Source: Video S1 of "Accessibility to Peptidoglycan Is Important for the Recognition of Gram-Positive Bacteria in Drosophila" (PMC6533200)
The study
The authors ask how two Drosophila peptidoglycan receptors, PGRP-SA and PGRP-LC, interact with whole Gram-positive bacteria. They compare normal bacteria with tagO mutants, which lack wall teichoic acids, surface polymers that cover the peptidoglycan.

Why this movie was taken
Test-tube binding assays used only the outer part of PGRP-LC, so the authors also filmed the full-length transmembrane receptor on living cells. Primary macrophages (hemocytes) bled from third-instar hml-GAL4; UAS-GFP-PGRP-LCx larvae were mixed with live, DAPI-stained bacteria. Green is GFP on the extracellular part of PGRP-LCx; magenta is presumably DAPI (colour key not stated). One panel shows two sequences in turn, labelled in the frames: S. aureus (to about 10 s of playback), then S. aureus ΔtagO (about 11-20 s). Scale bar 15 µm. No clock is printed; the methods give 15 min intervals for 12 h at 25°C, but whether each clip covers all of this is unsure. Images were denoised.

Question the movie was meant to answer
Where is the GFP signal over time, relative to the macrophage and the bacteria, with each strain?

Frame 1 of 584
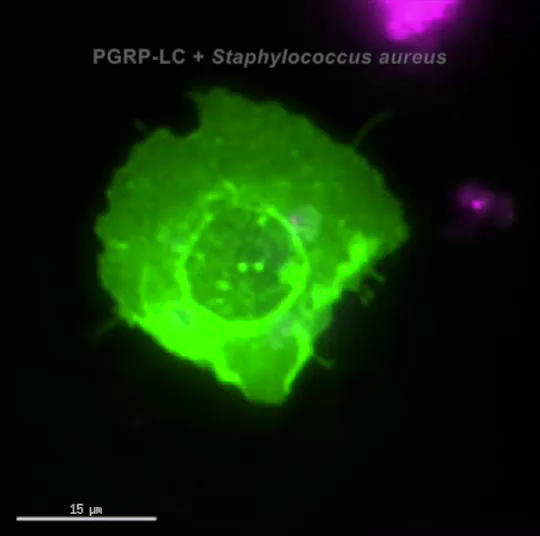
This is a living Drosophila macrophage meeting whole *S. aureus*. PGRP-LC is a transmembrane receptor whose outer domain can contact peptidoglycan at the cell surface. In other work, DAP-type peptidoglycan makes it multimerize and trigger Imd signalling, while the lysine type, which *S. aureus* carries, mainly activates Toll (PMC2483946). On *S. aureus*, wall teichoic acids cover the peptidoglycan, so the experiment asks whether the full-length receptor gathers at normal bacteria, and whether removing that cover (ΔtagO) changes this. GFP reports where the receptor is, not whether it is bound or signalling.

The macrophage is well spread, over 30 µm across, with a thin, ruffled lamella and a few fine filopodia or retraction fibres. PGRP-LC is spread at moderate level over the lamella and concentrated along folded edges and in a ring about 13 µm across. The ring is probably the rim of the domed cell body, where membrane is seen edge-on, because moesin-GFP macrophages from the same study show a similar ring inside a thin skirt. The nucleus is more likely a smaller, very faintly DAPI-positive zone within it. The small puncta are probably vesicles carrying receptor made by the GAL4 driver.

The clearest bacteria, a large clump and a smaller group, lie off the cell with no receptor around them. Several faint DAPI-positive patches of about 2-4 µm around the ring are probably bacteria on, under or already inside the cell. No clear receptor gathering at bacteria is evident yet.

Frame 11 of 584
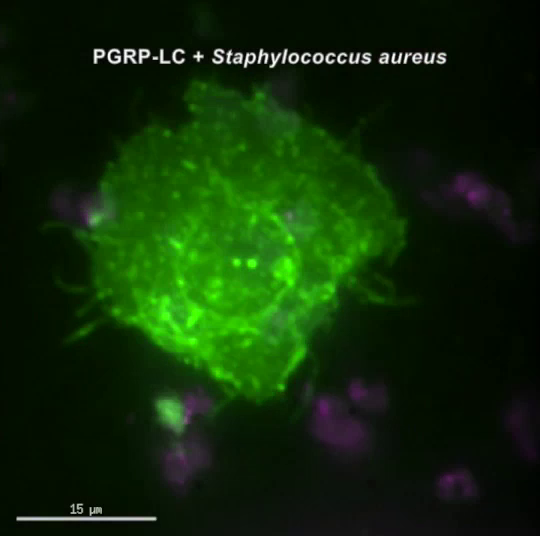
The macrophage now has bacteria at its margin, and its receptor pattern has become more punctate. The interval holds only two visible time steps, perhaps 30 min if the 15 min spacing applies. Small *S. aureus* groups have settled around the cell, and one touches its edge beside several filopodia. DAPI dominated there at first; PGRP-LC signal now overlaps it, a possible early gathering of receptor, or simply membrane folding around the bacteria. A second strongly GFP-positive patch sits among bacteria just off the cell, already bright when it appeared, so it may be receptor-bearing membrane shed by a macrophage, or fluorescent debris.

Over the cell, the smooth lamellar signal gives way to many puncta, while the ring at the cell-body rim dims. Receptor may be clustering or entering endosomes, but bleaching or a focus shift could contribute. The outline barely moves, while peripheral filaments look longer and more numerous, probably filopodia probing. The DAPI-positive patches over the cell stay where they were, without gaining a distinct receptor rim. No engulfment is visible.

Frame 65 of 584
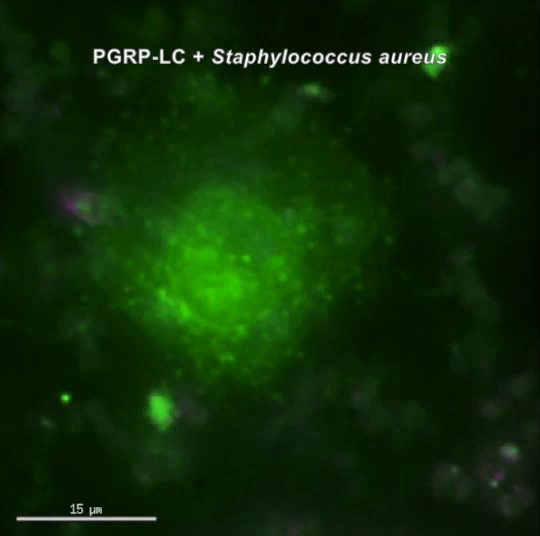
The macrophage loses its sharply receptor-lined surface without concentrating PGRP-LC around *S. aureus*. Over perhaps two to three hours at 15 min spacing, its peripheral filaments and folded edges fade first, then the lamella dims to scattered puncta over much of its former footprint, and finally the ring at the cell-body rim gives way to a central haze. The cell may be thickening or withdrawing surface membrane, with receptor moving into endosomes, but focus drift and bleaching could produce much of this. Lost signal alone does not show that the lamella retracted.

Faint clusters, probably bacteria, now occupy more of the surroundings. Their weaker DAPI would fit dilution by division, though bleaching is equally possible. They come to stand slightly above their surroundings in the GFP channel while their DAPI falls, so DAPI bleed-through does not explain this. The gain is only a few percent of the cell's signal, too weak to separate receptor from autofluorescence. The DAPI-positive patches over the cell keep their places and fade, showing no sign of new uptake. At the group touching the cell margin, GFP shrinks to small spots rather than building up, weakening the earlier suggestion of receptor gathering. Additional bright off-cell patches arrive already fluorescent, probably as debris or shed membrane. No engulfment is evident.

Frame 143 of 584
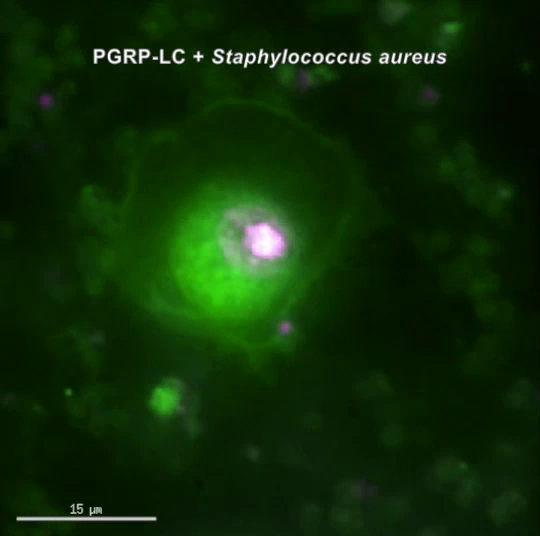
The macrophage is probably dying, with its surface becoming permeable. PGRP-LC puncta first fade into a smooth glow in a rounded cell body, and a dim, roughly 8 µm compartment becomes discernible, with a faint DAPI focus on one side. Then, within one step about two and a quarter hours into the interval, and about 5 h after the start if the spacing is 15 min, DAPI abruptly fills this compartment with granular signal around a brilliant 4-5 µm mass. The likeliest reading is that this is the nucleus, its DNA binding leftover dye that has leaked in, with the mass being condensed chromatin. The mass lights up exactly where the faint focus already lay, beside but apart from the bacteria-like patches, which favours chromatin over a newly engulfed clump.

GFP over the mass rises during the following steps while DAPI falls slightly, so it is not simply bleed-through; receptor-bearing cytoplasm above or below the nucleus is more likely than receptor gathering at bacteria.

A thin GFP-lined arc now outlines a smooth, dim periphery, perhaps the remaining lamella or a swollen membrane bleb. *S. aureus* toxins could cause such damage, but so could culture stress or illumination. Bacterial clusters outside glow somewhat more in the GFP channel, without distinct receptor rings.

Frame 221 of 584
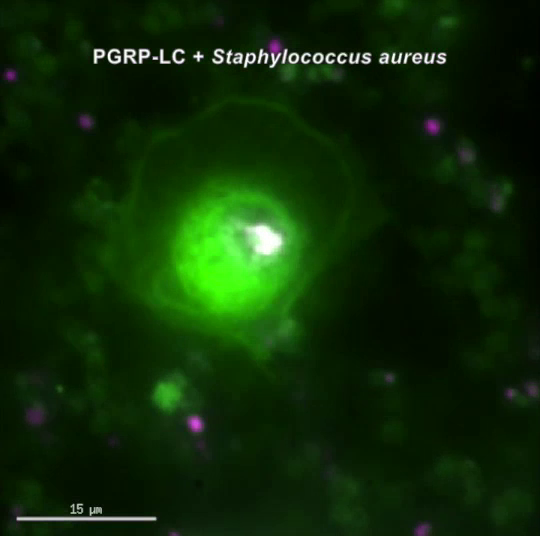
The macrophage appears to be in a late stage of death, with little remodelling of its surface. Over perhaps three to four more hours at 15 min spacing, the granular DAPI around the bright mass fades gradually, while the mass appears to shrink to about 3-4 µm and become irregular. Continued chromatin condensation in a collapsing nucleus is possible. However, DAPI over the nucleus as a whole roughly halves, so dye loss, bleaching or loss of DNA could also make the mass look smaller. A clump of living bacteria would be expected to grow, though a dead, engulfed one remains possible.

GFP strengthens steadily through the rounded cell body, by about a fifth, while the surroundings and a GFP-positive patch off the cell dim, so a general rise in brightness does not explain it. Continued receptor synthesis, compaction, autofluorescence of dying cytoplasm, or recovery of GFP quenched in acidic endosomes could each contribute, so brightness does not measure receptor abundance. Both signals are now strong over the mass, still not proof of receptor binding.

The thin peripheral arc holds its shape, favouring a residual attached lamella over a swelling bleb. Scattered DAPI-bright bacteria come and go, probably drifting through, and neither they nor the group at the margin acquire a distinct PGRP-LC ring.

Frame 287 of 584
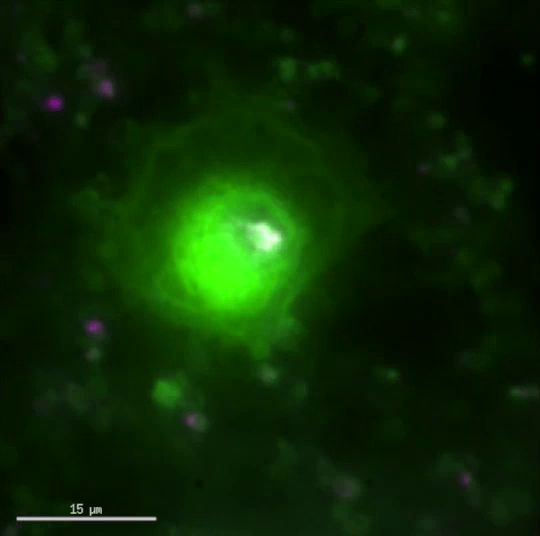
The macrophage stays in the same late, probably dying state, so the normal *S. aureus* sequence nears its end without PGRP-LC visibly gathering at bacteria. Over perhaps three hours at 15 min spacing, GFP rises slowly in the rounded body, while the DAPI-bright mass dims and shrinks slightly without moving. It still sits against a GFP-poor pocket, which fits condensed chromatin within a nucleus that excludes a membrane receptor, though a vacuole holding dead bacteria would look similar.

The thin peripheral arc keeps its place, then blurs in the last step. The rest of the cell softens too, so a focus shift is more likely than sudden membrane loss.

Bacteria outside do not overrun the field, as freely dividing *S. aureus* might over such a period; medium, temperature or DAPI may be restraining them. DAPI-bright ones still come and go, and none gains a receptor rim. Because the cell is probably dying, this absence says little about what a healthy macrophage's receptor would do.

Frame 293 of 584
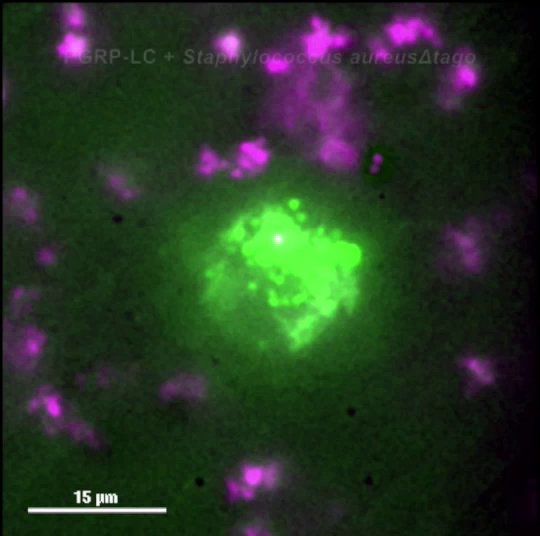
The first macrophage changes no further before its sequence ends. A different macrophage now begins the ΔtagO sequence, so the sudden contrast is not a response. This cell is compact, about 17 µm across, without the broad ruffled lamella seen at the start with normal *S. aureus*. PGRP-LC fills a very bright, irregular mass and many round bodies of about 1 µm, probably secretory or endosomal vesicles, though surface blebs are possible. A dimmer region on one side may be the nucleus, which would exclude this membrane receptor.

ΔtagO bacteria expose more peptidoglycan, yet the DAPI-bright clumps around the cell, the nearest about 3 µm away, carry no receptor rim. One coccus-sized DAPI spot overlies the receptor-rich mass. It could be an engulfed or attached bacterium, but GFP there is too saturated to show local gathering. The round bodies are already present at the start, so they cannot be credited to bacterial contact. Different starting health and display scaling make brightness comparisons between strains unsafe.

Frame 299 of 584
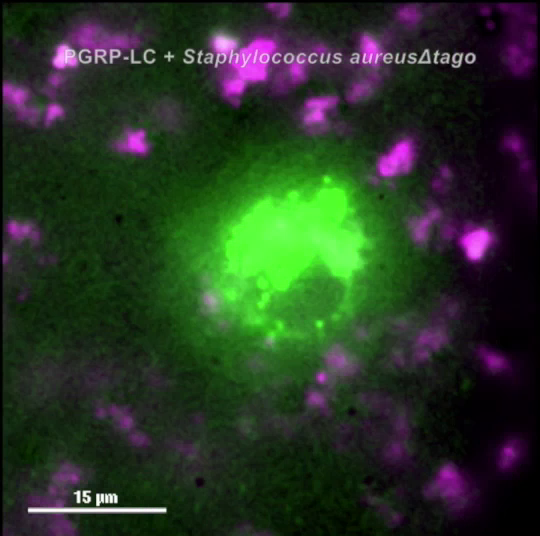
The macrophage reorganises in a single visible time step, perhaps 15 min, still without gathering PGRP-LC into a rim around ΔtagO bacteria. Receptor-bearing membrane now forms one broad bright mass, and most of the separate round bodies are no longer distinct. Vesicles may have clustered or fused, or membrane may have folded together, but cell rotation, a focus shift and saturated GFP could also hide them.

Beside the mass, a GFP-poor compartment about 8 by 5 µm becomes clear, edged by receptor puncta. It is probably the nucleus, though a vacuole is possible. It shows no strong DAPI filling, unlike the dying first macrophage, which weakly suggests that this cell's membrane is still intact.

The coccus-like DAPI spot over the mass is gone or masked, so uptake cannot be concluded. Bacterial clumps have shifted around the cell, and small ones now touch its margin. Their pale GFP overlap could be the cell's out-of-focus glow rather than receptor binding.

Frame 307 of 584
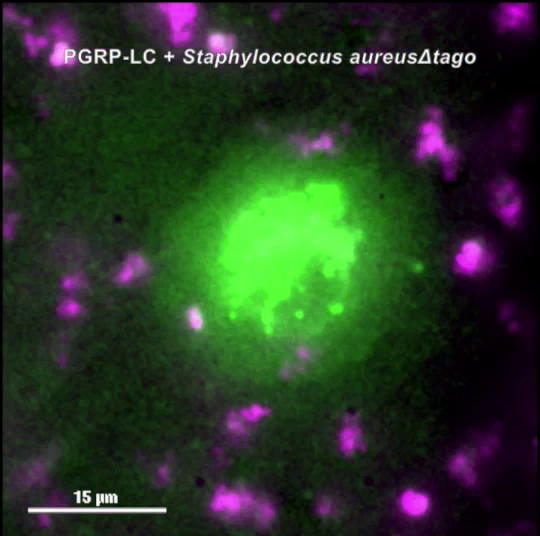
The macrophage again rearranges its receptor-bearing membrane in one visible step, perhaps 15 min, without forming a PGRP-LC rim around ΔtagO bacteria. The bright mass becomes smoother and covers part of the GFP-poor compartment, whose punctate border breaks up into a few larger spots. Vesicles may be merging or gathering over the probable nucleus, although cell rotation or a focus shift could also blur this border. The compartment still lacks strong DAPI filling.

A dim GFP zone around the mass looks broader and better bounded, with a new receptor spot about 6 µm beyond it. This could be a thin lamella spreading with a vesicle in it, but out-of-focus glow remains possible.

At the cell's margin, a DAPI-bright body about 2.5 µm long, perhaps paired cocci, now overlaps with GFP. Receptor may have bound there, yet a bacterial clump far from the cell looks equally pale, so bleed-through or autofluorescence could explain both. Most other clumps have shifted, and no uptake is visible.

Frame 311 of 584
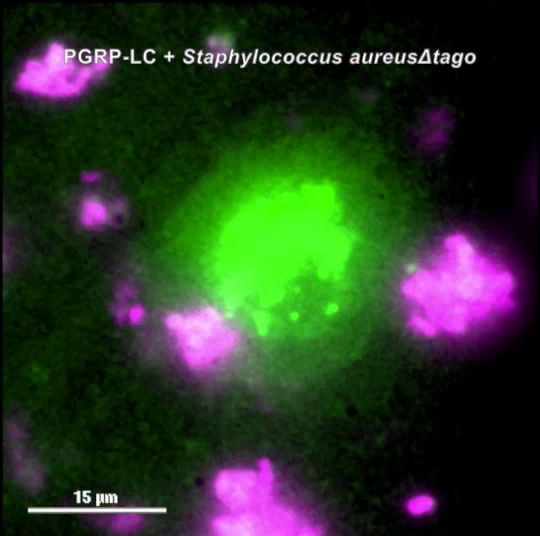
The ΔtagO bacteria now meet the macrophage as large aggregates, yet PGRP-LC still does not visibly redistribute toward them. In one visible step, perhaps 15 min, many of the small groups disappear and several clumps about 8-12 µm across appear. Division could not build them so quickly, so bacteria have probably stuck together, drifted in or settled. In other work, *tagO* mutants separate poorly and clump.

One clump now lies against the receptor-rich mass, where the paired cocci had been, probably touching the macrophage. It looks pale from GFP overlap, but a clump farther from the cell also has a pale core, so bleed-through or out-of-focus glow remains as likely as receptor binding. A receptor spot now borders this second clump, but it was there before the bacteria arrived and barely moved, so it was not recruited.

The mass and the GFP-poor compartment largely keep their shape. No membrane cup or uptake is visible.

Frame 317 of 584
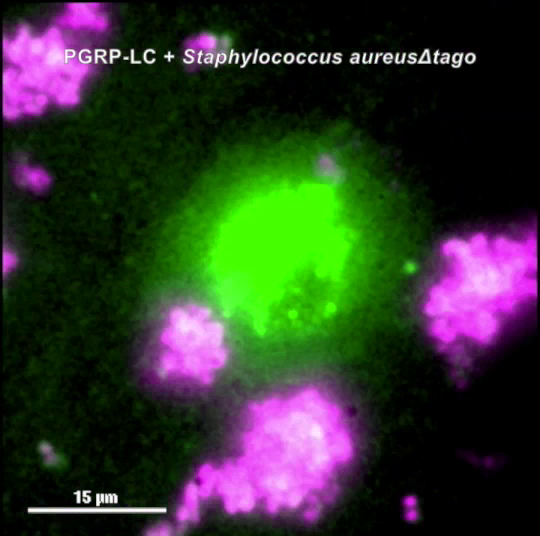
The ΔtagO aggregates are still gathering around the macrophage, which neither reaches for them nor draws PGRP-LC toward them. In one visible step, perhaps 15 min, a clump about 12-14 µm across comes to lie roughly 6 µm from the receptor-rich mass, probably by drifting or settling. Other clumps look larger and show individual cocci, which fits cells that stay stuck together, though sharper focus may contribute.

The clump beside the cell shifts about 1 µm outward and its neighbour about 2-3 µm, so neither seems firmly held by receptor. The spot that bordered the neighbour stays put and now stands clear of it, supporting the view that it was not recruited.

GFP overlap in the clumps is strongest in their interiors, not where they face the cell, which fits signal adding up through thick layers rather than a receptor rim. Its source is unclear. Autofluorescence or DAPI bleed-through is possible, although equally DAPI-bright ΔtagO clumps beside moesin-GFP macrophages in the same study show no such overlap at their own display settings. A new pale body of about 2 µm overlies the cell's far margin, perhaps attached bacteria, but a similar pair lies far away. The mass is more saturated, while the GFP-poor compartment persists without DAPI filling. The dim zone loses its distinct edge, weakening the lamella reading.

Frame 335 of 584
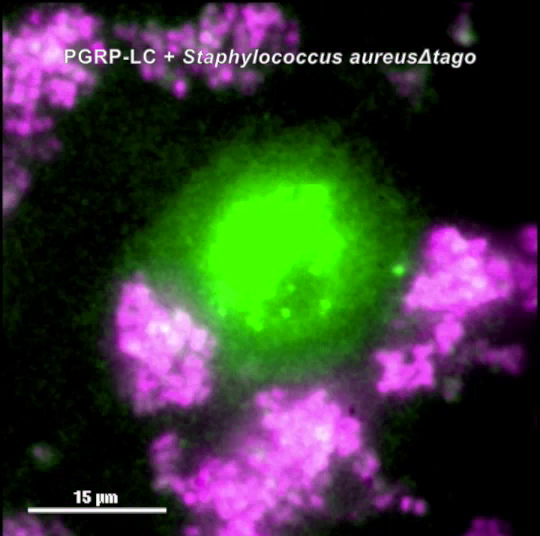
The ΔtagO aggregates are closing in around the macrophage, and discrete GFP spots become distinguishable in the clump beside it, while most PGRP-LC stays in the central mass. Over three visible steps, perhaps 45 min, this clump roughly doubles in area and lengthens along the cell's margin. Division without clean separation could contribute, but drifting or settling bacteria must explain the separate groups that appear elsewhere.

The spots, about 1 µm across, lie among DAPI-bright cocci mainly in the half of the clump nearer the cell and come to stand about 40% above the GFP around them. They could be receptor-bearing membrane or vesicles at exposed peptidoglycan. Weaker spots also appear in clumps more than 20 µm away, so free receptor-bearing debris or autofluorescence remains possible.

The clump near the older receptor spot touches it briefly, then lies 1-2 µm from it. The spot moves about 1 µm toward the cell body, mostly alongside the puncta at the GFP-poor compartment, so it is probably carried with the cell rather than drawn to bacteria. The dim GFP zone regains a rounded limit, with clumps facing its edge. This revives the possibility of a thin lamella, though glow from the saturated mass remains an alternative.

No continuous receptor rim or cup forms at these faces. The small pale body over the far margin disappears early, by detachment, focus change or unseen uptake. The compartment still lacks DAPI filling.

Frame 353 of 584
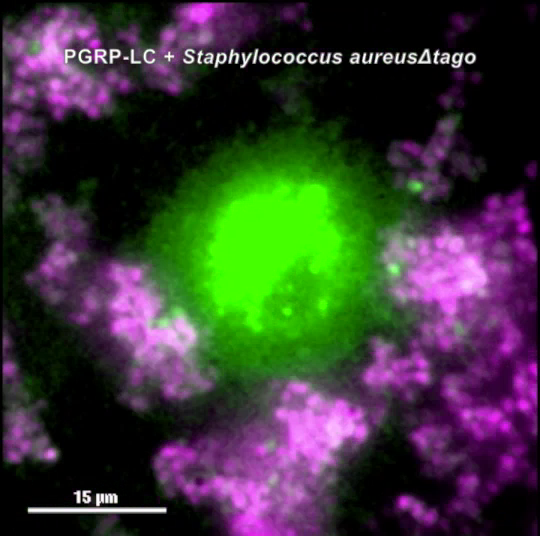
The ΔtagO aggregates now largely surround the macrophage, and the PGRP-LC-positive spots among them persist and become more widespread. Over three visible steps, perhaps 45 min, the spots already present in the adjacent clump stand out as a patch on its cell-facing side, and a new spot arises in loose bacteria just beyond the opposite margin. GFP over bacteria in the nearby clumps strengthens while their DAPI weakens, so DAPI bleed-through cannot be its main source. This could be receptor gathering on exposed peptidoglycan, through fine membrane processes or shed vesicles. However, similar spots lie in clumps 20 µm and more beyond the cell, so free receptor-bearing debris, another cell's membrane or autofluorescence could also explain them.

The older receptor spot barely moves; pale bacteria spread over it, so they came to the receptor rather than drawing it out. Bacteria fill much of the neighbouring space in abrupt steps, more by drift or settling than by division.

The central mass and GFP-poor compartment keep their form, without strong DAPI filling. No continuous receptor rim, cup or uptake is visible.

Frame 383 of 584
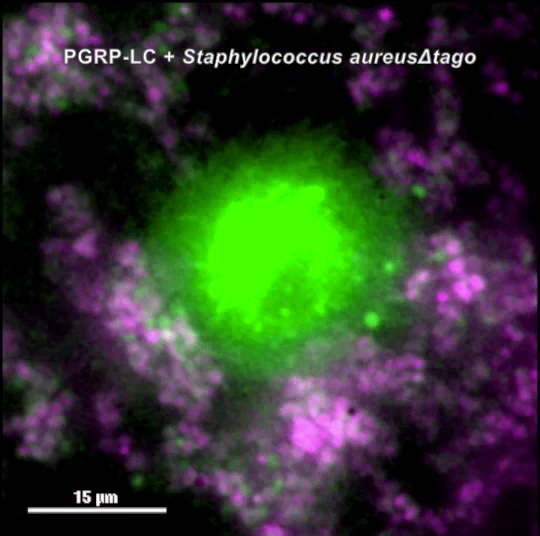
The macrophage keeps most of its PGRP-LC in the central mass, while ΔtagO bacteria pack closer around it. Over perhaps 75 min, pale cocci gradually fill the gap between one large aggregate and the cell's edge and come to overlap its dim GFP zone. They may be touching a thin lamella or lying in the glow of the saturated mass.

The receptor-positive patch in the adjacent clump persists, so it was not a passing flicker, but it does not extend into a rim. On the opposite side, the bacteria around the older receptor spot withdraw about 2 µm while the spot hardly moves, arguing against a firm receptor link there. A new round GFP body of about 1.5 µm appears in the last step near the margin, clear of bacteria, probably a vesicle or bleb, or one entering focus.

Many bacteria lose DAPI, even far from the cell, through dye dilution or bleaching. In the nearby aggregates the GFP overlap holds steady while DAPI falls by roughly a fifth, so their paling is dye loss rather than new receptor binding. For the same reason the GFP signal is not DAPI bleed-through; receptor that is already there, or autofluorescence, would keep steady in this way. The GFP-poor compartment remains without DAPI filling, and no uptake is visible.

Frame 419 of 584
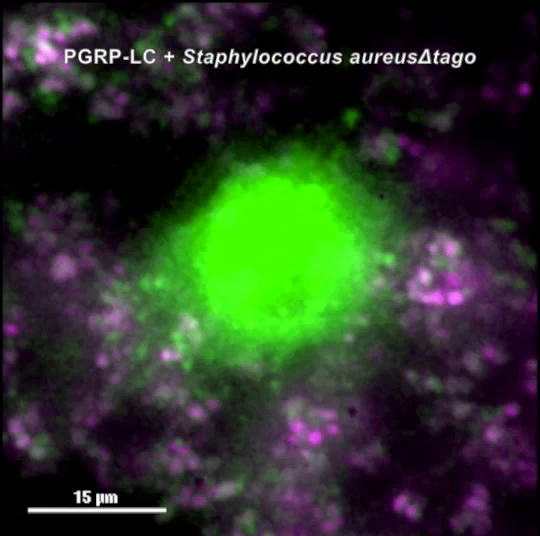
The macrophage is probably rounding and thickening while ΔtagO bacteria thin out around it. Over six visible steps, perhaps 90 min, the PGRP-LC-rich mass fills out gradually to about 17 µm, and GFP veils most of the GFP-poor compartment. Receptor-bearing membrane may be gathering above the nucleus, although slow focus drift or rising signal in a saturated region could look similar. DAPI still does not flood the compartment.

The large clump below the cell shrinks stepwise to a few bright cocci, and the layer between them breaks up. Dispersal, dye loss or focus drift fits better than uptake, since no cup appears and bacteria far away fade too.

Small GFP spots become more numerous among bacteria beside the persistent receptor patch, from about midway. This modestly strengthens local receptor gathering or shed membrane, but distant clumps gain GFP-positive spots as well. The older receptor spot stays near its place without pulling bacteria in. The round GFP body vanishes within one step, so it was transient or briefly in focus.

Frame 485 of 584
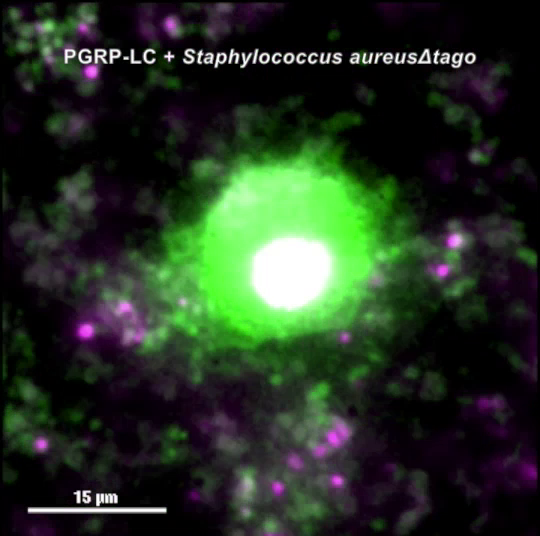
The macrophage has probably lost its membrane integrity. For five steps, perhaps 75 min, it stays rounded and DAPI-dark inside, with a trace of the GFP-poor compartment still visible. Then, within one step of perhaps 15 min, about 6.75 h into this sequence, DAPI floods an 8-9 µm round body where that compartment lay, and it stays there. That place, size and speed fit leftover dye entering the nucleus and binding DNA; uptake of bacteria would hardly fill it so suddenly. In the same study, three moesin-GFP macrophages with ΔtagO also fill their nuclei with DAPI together, just after their GFP is lost, which supports membrane failure.

Unlike the first macrophage, this cell shows no small condensed mass. However, the DAPI is patchy when it first enters and then saturates, so the chromatin's state stays unknown. Because both cells show flooding, it cannot be credited to ΔtagO; dye, illumination or culture stress may contribute. The overlap of both signals is probably receptor above the nucleus or bleed-through, not nuclear PGRP-LC.

Around the cell, GFP-positive spots and a ragged fringe become easier to see as bacterial DAPI thins. A spot over the lower bacterial clump persists for several steps, consistent with receptor-bearing membrane or shed vesicles at bacteria, but the GFP signal of distant bacteria also outlasts their DAPI, so autofluorescence remains possible. No receptor cup forms.

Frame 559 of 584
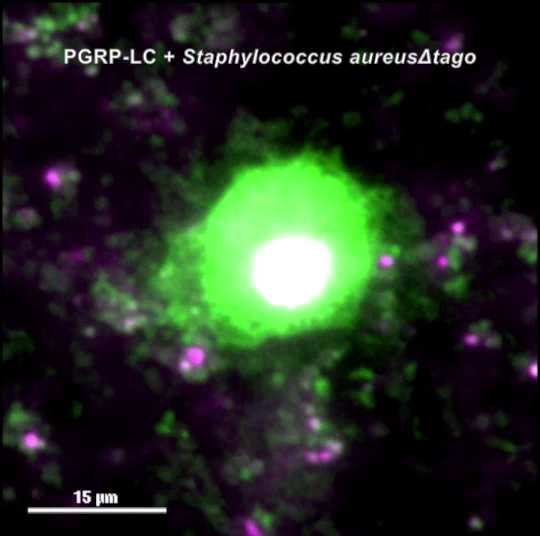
The macrophage is probably dead and now acts as a fixed body rather than a responding phagocyte. Over perhaps three hours, its rounded outline barely moves and DAPI still fills the 8-9 µm nucleus without shrinkage, though saturation would hide chromatin texture. PGRP-LC signal stays with the cell, as expected for a receptor anchored in membranes. In the same study, moesin-GFP, which is not a membrane-spanning protein, vanishes from macrophages at about the time their nuclei take up DAPI.

ΔtagO bacteria still settle against it. DAPI-bright cocci appear at two places on its ragged fringe and stay for several steps, one joined late by a brighter neighbour. Such retention suggests sticking, to receptor, other surface molecules or bacteria already there. At the earlier of this pair, GFP rises by more than half over about two hours while its peak DAPI drops only slightly, so its paling is more than dye loss. Receptor-bearing membrane may have gathered on it, or it may have been drawn into the fringe, whose GFP also rises around it. The newcomer shows little GFP of its own. It settles beside a curved GFP-positive edge of the fringe that was already there, so this is not a newly formed cup. The GFP spot over the lower clump persists, probably as stable membrane debris or autofluorescent material. No receptor ring forms around whole bacteria, and no uptake is visible.

